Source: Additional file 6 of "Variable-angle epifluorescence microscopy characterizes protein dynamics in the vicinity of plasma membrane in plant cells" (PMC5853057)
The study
The authors use variable-angle epifluorescence microscopy (VAEM), in which a laser enters at a steep sub-critical angle and lights a thin layer close to the coverslip, to follow fluorescently tagged proteins at and just beneath the plasma membrane of living Arabidopsis thaliana seedlings.

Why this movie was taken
It is part of a two-colour comparison of two proteins linked to endocytosis. The seedlings (4 to 5 days old) co-express clathrin light chain (CLC)-GFP, green, which marks clathrin, and mCherry-FLOT1a, red, a flotillin proposed to act in a clathrin-independent endocytic pathway. It goes with a figure panel for which no drug treatment is mentioned. It is a single merged panel, 50 by 50 pixels, 99 frames, with no printed clock or scale bar. The related figure gives 200 ms between frames; whether this holds for the movie file is not stated. Pixel size and the tissue filmed are not stated for this movie.

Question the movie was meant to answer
How are the green and red signals distributed relative to each other near the plasma membrane, and how does each behave over time?

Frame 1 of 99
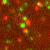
The cortex of a living Arabidopsis cell is running two pieces of membrane-trafficking machinery side by side, and both are already assembled into discrete spots in the thin layer at and just under the plasma membrane. Clathrin light chain binds clathrin heavy chain in the lattice that bends membrane into coated vesicles. In other Arabidopsis work, productive CLC spots at this surface last about 42 s in roots and 33 s in hypocotyls before the vesicle departs, and its coat comes off only later, on the way to endosomes [PMC7012609]. Some clathrin also rides on trans-Golgi/early endosomes passing beneath. FLOT1a, a flotillin, is thought to scaffold sterol-rich membrane domains and to feed a clathrin-independent uptake route. The movie asks whether the two proteins share sites and whether their spots persist, move or turn over alike.

At this moment they mostly occupy separate sites: two strong CLC-GFP spots lie beside, rather than on, a bright mCherry-FLOT1a patch, and other FLOT1a spots stand alone. A few places carry both signals, notably a FLOT1a spot abutting a weaker CLC one; spots this close cannot be resolved, so contact may be only proximity. FLOT1a's signal also spreads between spots, probably as unclustered membrane protein plus background. The uneven CLC brightness could reflect coats at different stages or depths, which one frame cannot distinguish.

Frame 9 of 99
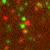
Both machineries are holding their sites: the paired CLC-GFP spots and the FLOT1a patch beside them stay separate, with only slight jitter, and none merges or vanishes. If the 200 ms interval applies, this spans about 1.6 s, a small part of the tens of seconds a clathrin coat typically takes to form and leave in other plant work. Persistence therefore fits coats anchored at the membrane, but cannot yet separate them from slower structures. The stable spacing makes chance crossing of two freely moving compartments less likely here, though not a functional link.

The two FLOT1a pools already behave differently. The diffuse mCherry between spots drops by about a sixth across the field, probably bleaching, while the patch by the clathrin pair stays bright.

The weaker CLC signal above the pair is less steady: it stretches toward the pair, then fades into two dim spots. This could be a clathrin-bearing endosome moving beneath the membrane or noise around faint coats. The dual-signal spot near the upper edge also dims late, perhaps through loss of protein or a small change in depth. The abutting FLOT1a and CLC spots below the pair remain together, about one pixel apart, so their association outlasts a momentary encounter.

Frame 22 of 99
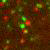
Clathrin and flotillin keep their separate sites, but the clathrin structures are not all equally steady. The lower CLC-GFP spot of the pair and the FLOT1a patch hold position and stay strong, as expected of assemblies anchored at the membrane; the diffuse FLOT1a signal around them falls by about another fifth, so the patch stands out more. The upper CLC spot stays compact at first, then lengthens obliquely toward the FLOT1a patch without overlapping it. It may be a coat shifting slightly or a second, unresolved clathrin structure beside it; nothing shows a vesicle leaving.

Below the pair, the dual signal stays lopsided as it was at the start, with FLOT1a on one side and CLC on the other, half a pixel to a pixel apart. This favours two close neighbours over one shared structure, though noise and compressed colour could contribute. The faint CLC signal above the pair flickers in place, weakening my earlier suggestion of a passing endosome. Farther below, a faint CLC spot nearly disappears by mid-interval and then returns near the same place, a dip too short to call one coat leaving and another forming. Toward the upper right, a CLC-rich double spot brightens beside FLOT1a, perhaps through recruitment or a change in depth. At 200 ms per frame, this covers only about 2.6 s.

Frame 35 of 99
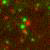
Clathrin and flotillin keep their neighbouring sites here, while weaker assemblies elsewhere lose signal. The lower CLC-GFP spot and the FLOT1a patch stay strong. The upper CLC spot stretches briefly, becomes compact, dims, then recovers, so its earlier lengthening was probably transient flicker or slight rearrangement, not a vesicle departing.

Toward the upper right, the CLC double spot reduces to one spot and then becomes faint, so the brightening I noted earlier did not last. Its FLOT1a neighbour also weakens late; joint dimming could mean both moved deeper out of the illuminated layer, although separate losses are possible. The lone FLOT1a spot below the cluster fades more gradually, through dispersal, retreat from the surface or mCherry bleaching.

Below the pair, the CLC partner of the FLOT1a spot loses about half its signal while FLOT1a dims much less. The two draw no farther apart; the clathrin side simply weakens, by coat loss, departure or a change in depth. Unequal loss strengthens the case for close neighbours over one shared structure. At the upper left, a bright CLC spot edges inward by about a pixel. The central cluster shifts slightly the same way, so this is not yet distinct from a small drift of the whole cortex.

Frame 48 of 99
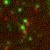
Clathrin and flotillin now diverge: the CLC-GFP spots mostly hold or gain signal while most FLOT1a sites weaken. The FLOT1a patch beside the clathrin pair dims by about the middle of the interval and stays weaker, and the FLOT1a spot to its left keeps fading. Loss across separate sites makes mCherry bleaching a likely contributor, though dispersal of flotillin clusters remains possible. The lone FLOT1a spot below goes differently: it holds, then in the last few frames stretches toward the spot beneath the pair and dims sharply. That is too abrupt for bleaching alone and fits a domain breaking up or moving off, though the signal is faint. Both CLC spots of the pair persist, and the faint one above them gradually becomes a compact, brighter spot, consistent with clathrin recruitment or movement closer to the surface.

Toward the upper right, CLC recovers early while its FLOT1a neighbour later becomes diffuse, which weakens my earlier idea that both retreated together.

Below and to the right of the pair, a CLC spot creeps a couple of pixels toward the cluster and loses its FLOT1a-like tint. The upper-left CLC spot moves about two pixels sideways near the end, while the pair shifts less and other spots do not follow, so it now moves on its own. These could be mobile clathrin-bearing endosomes or laterally drifting coats; neither visibly leaves the surface.

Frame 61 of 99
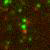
The flotillin patch beside the clathrin pair is the main site to change: FLOT1a holds there and even looks stronger for most of the interval, then fades over the last few frames to a faint trace. The FLOT1a-rich spot just below the pair stays visible and looks redder at the end, although coarse colour compression makes its sharp edge unreliable. Such unequal behaviour argues against the bleaching I favoured earlier as the whole explanation; the patch may have dispersed or left the illuminated layer, but no departing carrier is seen.

Both CLC-GFP spots outlast this loss, so their persistence does not depend on a bright FLOT1a neighbour over these few seconds. The pair gradually rotates and draws slightly closer, the lower spot sliding beneath the upper without merging, probably through small lateral movements of coats or underlying endosomes. At the upper left, CLC lengthens into an uneven double signal and stops moving inward, suggesting a second clathrin structure alongside the first rather than continued travel.

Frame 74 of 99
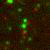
The clathrin population now separates more clearly into mobile and nearly stationary structures. The upper-left CLC-GFP spot pauses at first, then from about a third of the way through travels steadily sideways by about four pixels in under 2 s, compact during the run and broader again by the end. I wrote earlier that it had stopped moving inward, but that was only a pause. Large, highly mobile clathrin structures seen in this layer of Arabidopsis root cells are trans-Golgi/early endosomes, which move along actin [PMC7012609]. Its brightness and stop-and-go travel fit that identity better than an anchored coat, though no marker here confirms it.

Both CLC spots of the pair stay strong and unmerged and shift by about a pixel or less, consistent with anchored coats. Beside them, weak FLOT1a signal reappears and flickers, so the patch had not wholly left or dispersed. The FLOT1a spot below the pair fades gradually into a diffuse remnant, through bleaching, dispersal or retreat. At the upper right, CLC dims while FLOT1a persists weakly beside it, again suggesting that the neighbours change independently.

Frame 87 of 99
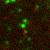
The mobile clathrin compartment at the upper left now resolves into two. Its CLC-GFP signal, already broad at the start, shows two peaks by a little before midway and then becomes two bright spots roughly six pixels apart, one on each side of the original position. An endosome may be dividing or stretching, or two overlapping clathrin-bearing endosomes may be moving apart; the uneven double outline seen before the run makes two travelling together quite possible, and the edge of the field hides part of them. Either way, this supports motile compartments over one anchored coat.

The central clathrin pair widens its spacing by about a pixel, then closes again as the lower spot edges sideways. Both spots remain, so this looks like local jitter of anchored coats, with no vesicle release. The upper one dims somewhat over the last few frames, still within its earlier flicker.

FLOT1a below the pair recovers as a compact spot, so the diffuse remnant I described was a temporary dip, not its loss. CLC signal reappears against one side of it at the end as FLOT1a dips again. At the upper right, FLOT1a weakens while CLC persists, probably through bleaching or dispersal.

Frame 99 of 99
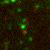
The two clathrin assemblies of the central pair now part ways. The upper CLC-GFP spot dims through the interval, fastest over the last five or six frames, and ends at just over half its starting brightness as a faint remnant. The lower one stays compact, loses only about a fifth, and ends about a pixel farther from it. Other CLC spots fade little, so bleaching or a general focus change could explain only part of the upper spot's loss. A vesicle starting inward or a coat disassembling would lose signal this way; the first is the likelier ending in Arabidopsis, where coats stay on after departure [PMC7012609]. But the upper spot has dimmed and recovered before, and the movie ends before it disappears.

At the upper left, one of the two CLC spots becomes faint and drawn out while the other stays compact, favouring two separate compartments by now.

FLOT1a below the pair stays compact after its brief CLC neighbour fades within about four frames, so that contact was short-lived. Across the roughly 20 s recorded, if 200 ms applies, the two proteins mostly occupy neighbouring sites and change independently, with no clear joint departure.

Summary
The Arabidopsis cell cortex runs two membrane-trafficking systems side by side. Clathrin coats bend membrane into vesicles, and clathrin also sits on trans-Golgi/early endosomes. FLOT1a is thought to organise sterol-rich domains that feed a clathrin-independent route. Times assume 200 ms per frame, about 20 s in total.

From 0 to 4 s (frames 1–22), a pair of CLC-GFP spots lies beside a FLOT1a patch, with a CLC/FLOT1a neighbour pair just below; the diffuse mCherry signal falls by about a third while the patch holds. From about 5 to 7 s, the CLC partner below loses half its signal. From 7 to 9 s the patch dims, a lone FLOT1a spot below is abruptly lost and a faint CLC spot above the pair brightens. By about 12 s (frame 61) the patch falls to a trace, later flickering. From about 13 to 15 s, an upper-left CLC structure travels about four pixels, and by 17 s (frame 87) it appears as two. Over the last 3 s or so, the upper CLC spot of the pair fades to a remnant while the lower persists. One weak FLOT1a spot below the pair also remains.

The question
The movie answers this partly. Clathrin and flotillin mostly occupy separate, often neighbouring sites: frames 1 and 22 show CLC beside the FLOT1a patch, and in the mixed spot below the two signals sit up to about a pixel apart from the start, favouring two neighbours. True sharing at unresolved spots cannot be excluded. Over time the proteins change independently: CLC fades beside a FLOT1a spot that stays (frames 22–40), CLC outlasts the FLOT1a patch (48–74), one CLC spot moves (44–99), and another fades alone (82–99). FLOT1a spots mostly stay in place but weaken. The steady loss of diffuse mCherry, fastest at the start, suggests bleaching, so FLOT1a lifetime cannot be read, although two sites drop too abruptly for bleaching alone. Twenty seconds in a tiny field cannot establish coat lifetimes (33–42 s in other Arabidopsis work [PMC7012609]), uptake or typical colocalisation.

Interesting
The clathrin pair and its FLOT1a patch stay close neighbours for about 11 s, yet tracked Arabidopsis Flot1 particles elsewhere dwelt only about 1 s [PMC9127874]. The patch could be a larger, longer-lived domain marking a cortical hot spot, perhaps held by the cell wall or sterols. I am unsure, because the field is small and perhaps chosen for this cluster, and the tracking differed. Compare spacing with randomised positions across many cells, then perturb sterols or the wall. Actin is a weaker candidate, since plant clathrin events proceed without it [PMC7012609].

The travelling upper-left clathrin structure becomes two (frames 74–99). It could be an endosome dividing or two overlapping ones separating; its double outline before the run (frames 52–61) leans toward two. I am fairly confident of the motion, but not of division, since the field edge hides part of it. Film a larger field with a trans-Golgi marker such as VHA-a1, with and without latrunculin B, which should halt an endosome but not a coat's turnover.

The upper CLC spot fades by about half while its neighbour loses about a fifth (frames 87–99). This could be inward departure or coat loss, with moderate-to-low confidence because it recovered from earlier dimming and the movie ends. Record for minutes with a dynamin-related protein or TPLATE marker, and alternate evanescent and deeper illumination to separate disassembly from retreat.

